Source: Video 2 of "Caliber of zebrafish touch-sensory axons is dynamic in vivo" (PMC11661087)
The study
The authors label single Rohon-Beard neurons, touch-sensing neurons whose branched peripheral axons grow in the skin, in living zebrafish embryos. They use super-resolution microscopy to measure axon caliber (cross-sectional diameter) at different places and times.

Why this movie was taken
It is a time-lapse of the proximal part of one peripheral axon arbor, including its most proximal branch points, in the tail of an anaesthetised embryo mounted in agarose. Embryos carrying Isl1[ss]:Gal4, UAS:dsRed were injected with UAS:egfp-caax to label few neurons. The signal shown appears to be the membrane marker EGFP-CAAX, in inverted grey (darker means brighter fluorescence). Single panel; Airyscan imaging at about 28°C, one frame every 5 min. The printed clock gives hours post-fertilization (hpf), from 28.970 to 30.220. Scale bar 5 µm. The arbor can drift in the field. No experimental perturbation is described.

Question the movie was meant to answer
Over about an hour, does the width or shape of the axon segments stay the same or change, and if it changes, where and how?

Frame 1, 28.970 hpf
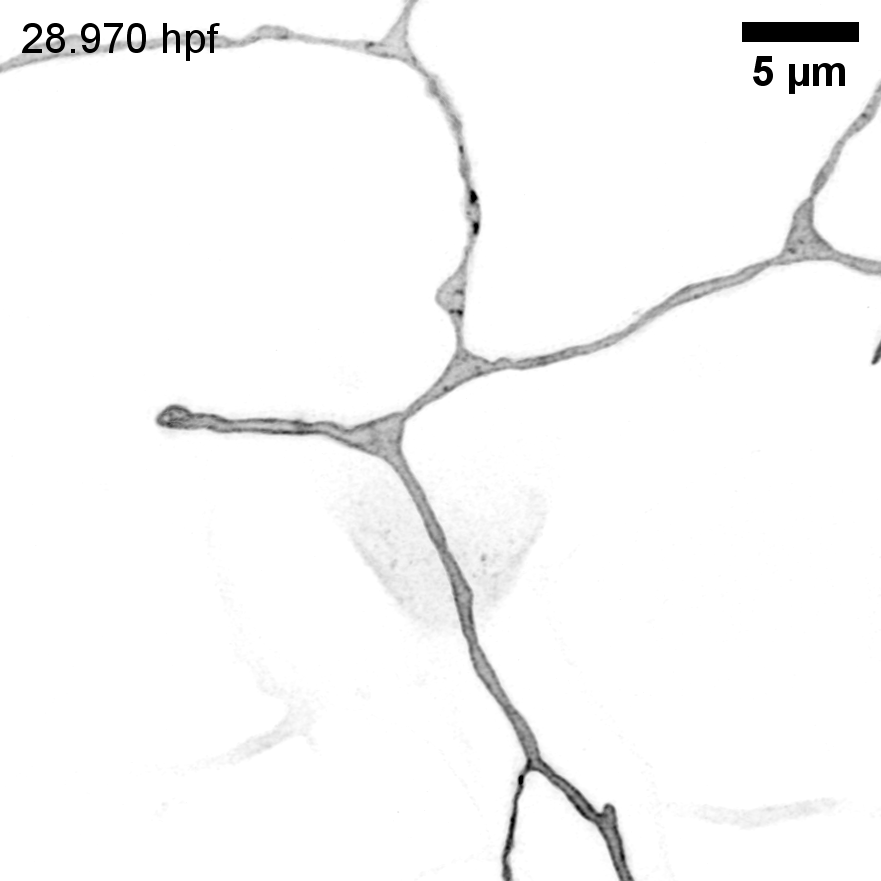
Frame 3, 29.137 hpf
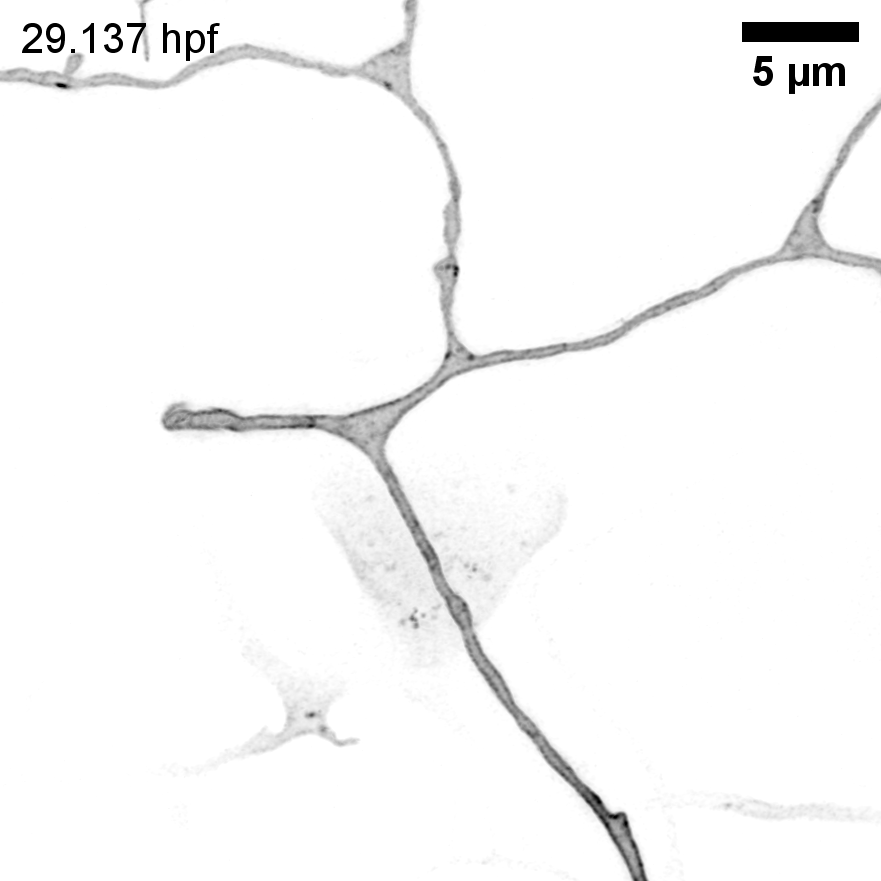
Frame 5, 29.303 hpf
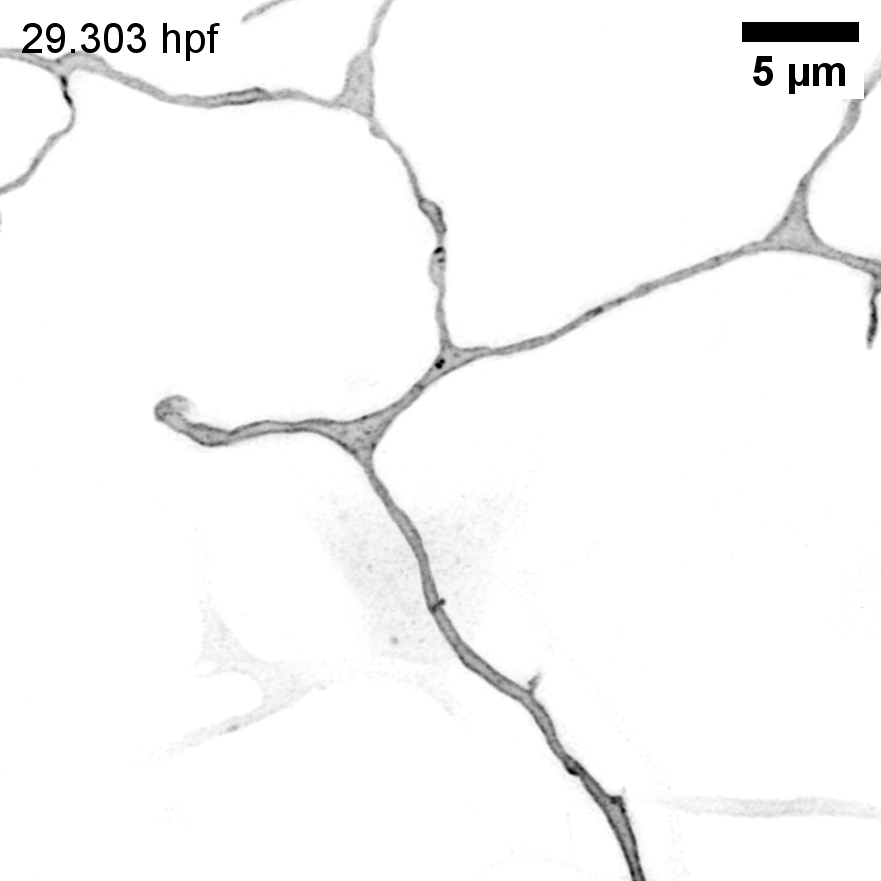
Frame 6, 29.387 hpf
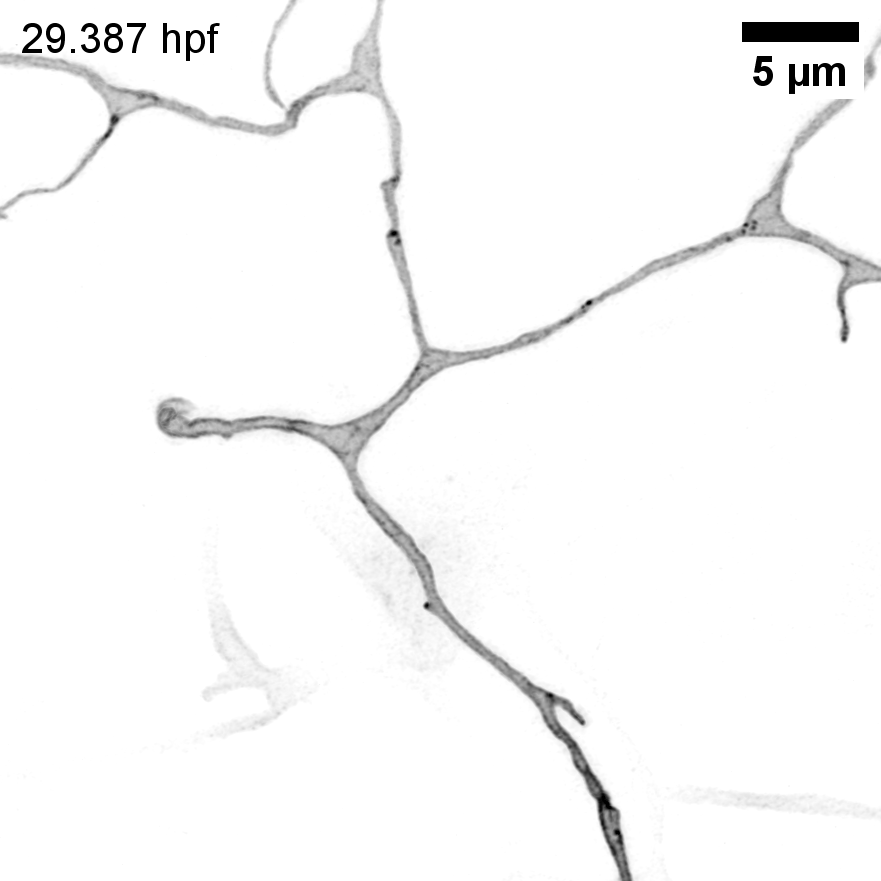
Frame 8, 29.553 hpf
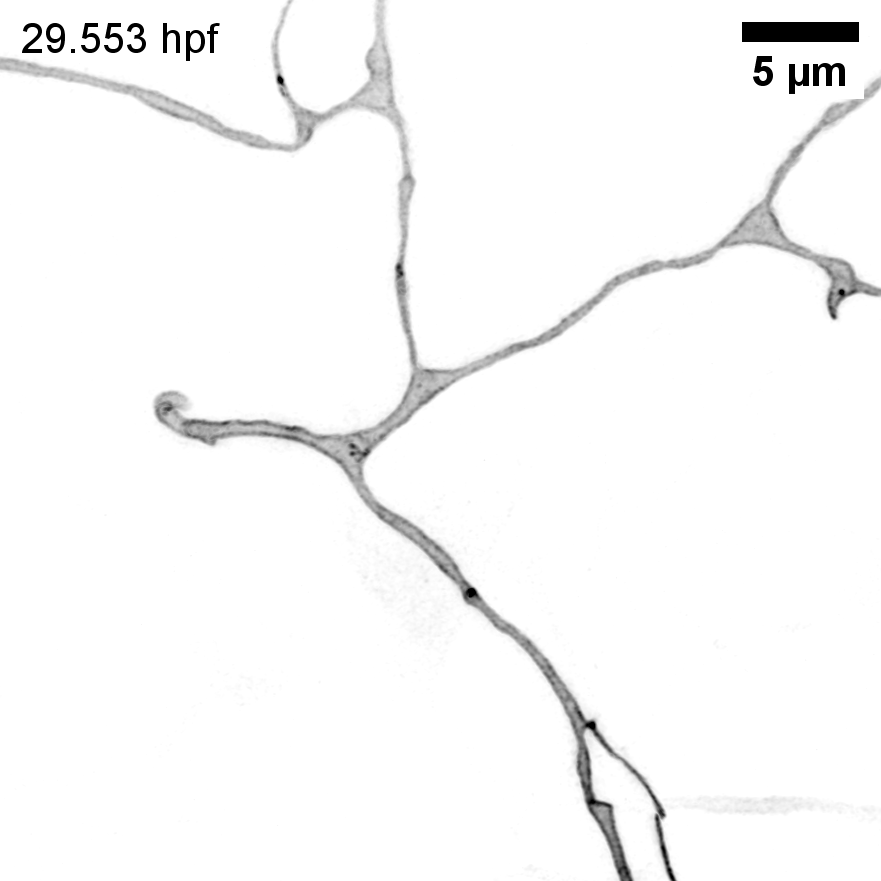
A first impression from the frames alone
One fixed spot on the stem cycles between swelling, membrane-rich spot and spike all movie long. Frames show a local feature on the stem in essentially every frame at about the same distance from the central fork: a swelling (1-3), compact membrane-rich spot (4), short spike (5), round spot (6-9), small bump or spot (10-13), and swelling again (14-16). The notes treat these as bulges that come and go. Their common address suggests one persistent site that changes form, unlike the travelling beads on the ascending branch. In the early frames the site lies near the lower edge of the faint wedge-shaped cell. Inference: a fixed contact, such as a skin cell border, adhesion site or cytoskeletal discontinuity, may trap cargo, pinch the axon and sometimes seed a protrusion. Caliber noise would then be partly set by local surroundings. Positions are by-eye estimates.

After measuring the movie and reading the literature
One fixed thick, membrane-rich spot on an axon
In one zebrafish touch axon filmed for 80 minutes, one place on the stem stays richer in membrane and usually wider while its shape changes irregularly; why that place is special is not shown, and a check in a second movie argues against skin-cell borders as the general cause.

Touch-sensing axons in fish skin change width within minutes. The first reader proposed that one spot on this stem, about 8 µm from the central fork, was special all movie long. Measurement agrees, for one site in one arbor. I traced and straightened the stem in all 17 frames and aligned it to the fork. Membrane signal peaks at 7.99 µm, well above random shifts (p=0.0005), separately in frames 1-8, 9-17, odd and even frames. It is the strongest feature of the segment in 14 of 17 frames and exceeds its flanks in 17 of 17. Width peaks there too but more weakly (p=0.002 overall; not significant in frames 1-8 or odd frames). Neither of the two other segments tested has a significant fixed site.

Two parts of the wording fail. The form changes (swelling, dark spot, a spike in one frame, swelling) are irregular, not a cycle. And the site is marked by a lasting excess, not by greater fluctuation: width varies more at 10-12 µm.

The proposed cause, a skin-cell border, is untested here because Video 2 has no skin label. The faint wedge-shaped cell ends 0.5-1.9 µm beyond the site in frames 1-6 and later fades. Video 4, with basal cells labelled, first seemed to support the idea: after a basal cell divides, the new border crosses the axon at a thick place in 8 of 8 frames. Following the axon itself shows that this bulge already existed before the border, in both earlier frames. So the border did not create it. Of 40 other detected border crossings, repeat views of a few borders, only 6 had a width ratio above 1.1, and the outer border on the same axon shows no consistent excess. Borders as a general rule are therefore unlikely, though a border at this one site is not excluded.

What does repeat is persistence: the Video 4 bulge stays near the same fraction of the axon for 10 of 10 frames, and two Video 3 clips keep a changing feature at one place. I favour a site intrinsic to the axon, such as docked cargo or a local cytoskeletal difference (about 0.55, inferred; no marker tests it).

The paper already describes focal inflation and recurring constriction points (Fig 5B, D), and scored this stem only at 3 µm. Figures 7 and 8 compare whole cells and time points, not borders. Cultured mouse axons also swell at preferred sites marked by mitochondria. The finding is real but a new case of a known kind.

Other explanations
1. Skin-cell border or contact sets the site (about 0.25). For: the faint cell's edge crosses the stem 0.5-1.9 µm beyond the site in frames 1-6; faint outlines approach the stem near 6-8 µm late; in Video 4 a new border lies at a bulge in 8 of 8 frames (0.48-0.58 versus 0.36-0.40 µm). Against: that bulge predates the border, so the border did not make it; among 40 other automatically detected border crossings (repeat views of a few borders, not checked by hand) width ratio exceeded 1.1 in only 6; the outer border on the same axon shows no consistent excess; the faint cell's edge later retreats to 6.3-8.2 µm while the site stays (frames 8-11, though that cell is fading).
2. Bend or attachment point seen in projection (about 0.12). For: curvature peak at 8.2 µm in frames 1-8 (p=0.026). Against: gone in frames 9-17 (p=0.17, peak elsewhere) while the intensity peak remains.
3. Unrelated pearls crossing by chance (about 0.04). Against: p=0.0005, independent halves agree. For: 5-min sampling cannot follow single pearls.
4. Artefact of the faint cell, drift or display (about 0.04). Against: site persists in frames 12-17 after the faint cell is gone; alignment is to the fork; no repeated frames.

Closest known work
Nearest: PMC11661087 itself (opened; published version PMC12114523, passages read). Same: focal, sometimes recurring swelling or constriction at a place. Left as new: the measurement that one address keeps an excess for 80 min while changing form between swelling, dark spot and (one frame) spike.
PMC9406316 (opened: abstract passages, figure legends): cultured mouse CNS axons swell where unsupported, and preexisting mitochondria mark preferred sites of induced swelling. Same: surroundings or cargo fix swelling position. Differs: culture, fluid puffing.
Not opened, abstracts only: PMC11706780 (membrane mechanics and pearls), PMC5563073 (RNA granules dock at branch sites), PMC3121664 (F-actin in Rohon-Beard axons).

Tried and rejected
Withdrawn from my first version: that a new skin border imposes the thick site in Video 4. I had measured the pre-border frames at the greenest point (7.3 and 8.0 µm), missing the bulge at 8.5-8.8 µm that already existed.
Also rejected: chance crossings; a property of every segment; a bend as whole cause; site exactly on the faint cell's edge; caliber variance peaking at the site; regular cycling. Site-edge co-movement (r=0.67, p=0.10 lower side, frames 1-7; r=0.85, p=0.03 upper side, frames 1-6) not counted: both share fork-position error. Colour bleed in Video 4 excluded. Border crossings in a check were found automatically and repeat the same few borders. A gain-6 view was uninformative; the first Video 4 script failed. Video 1 not opened (low-magnification development movie).

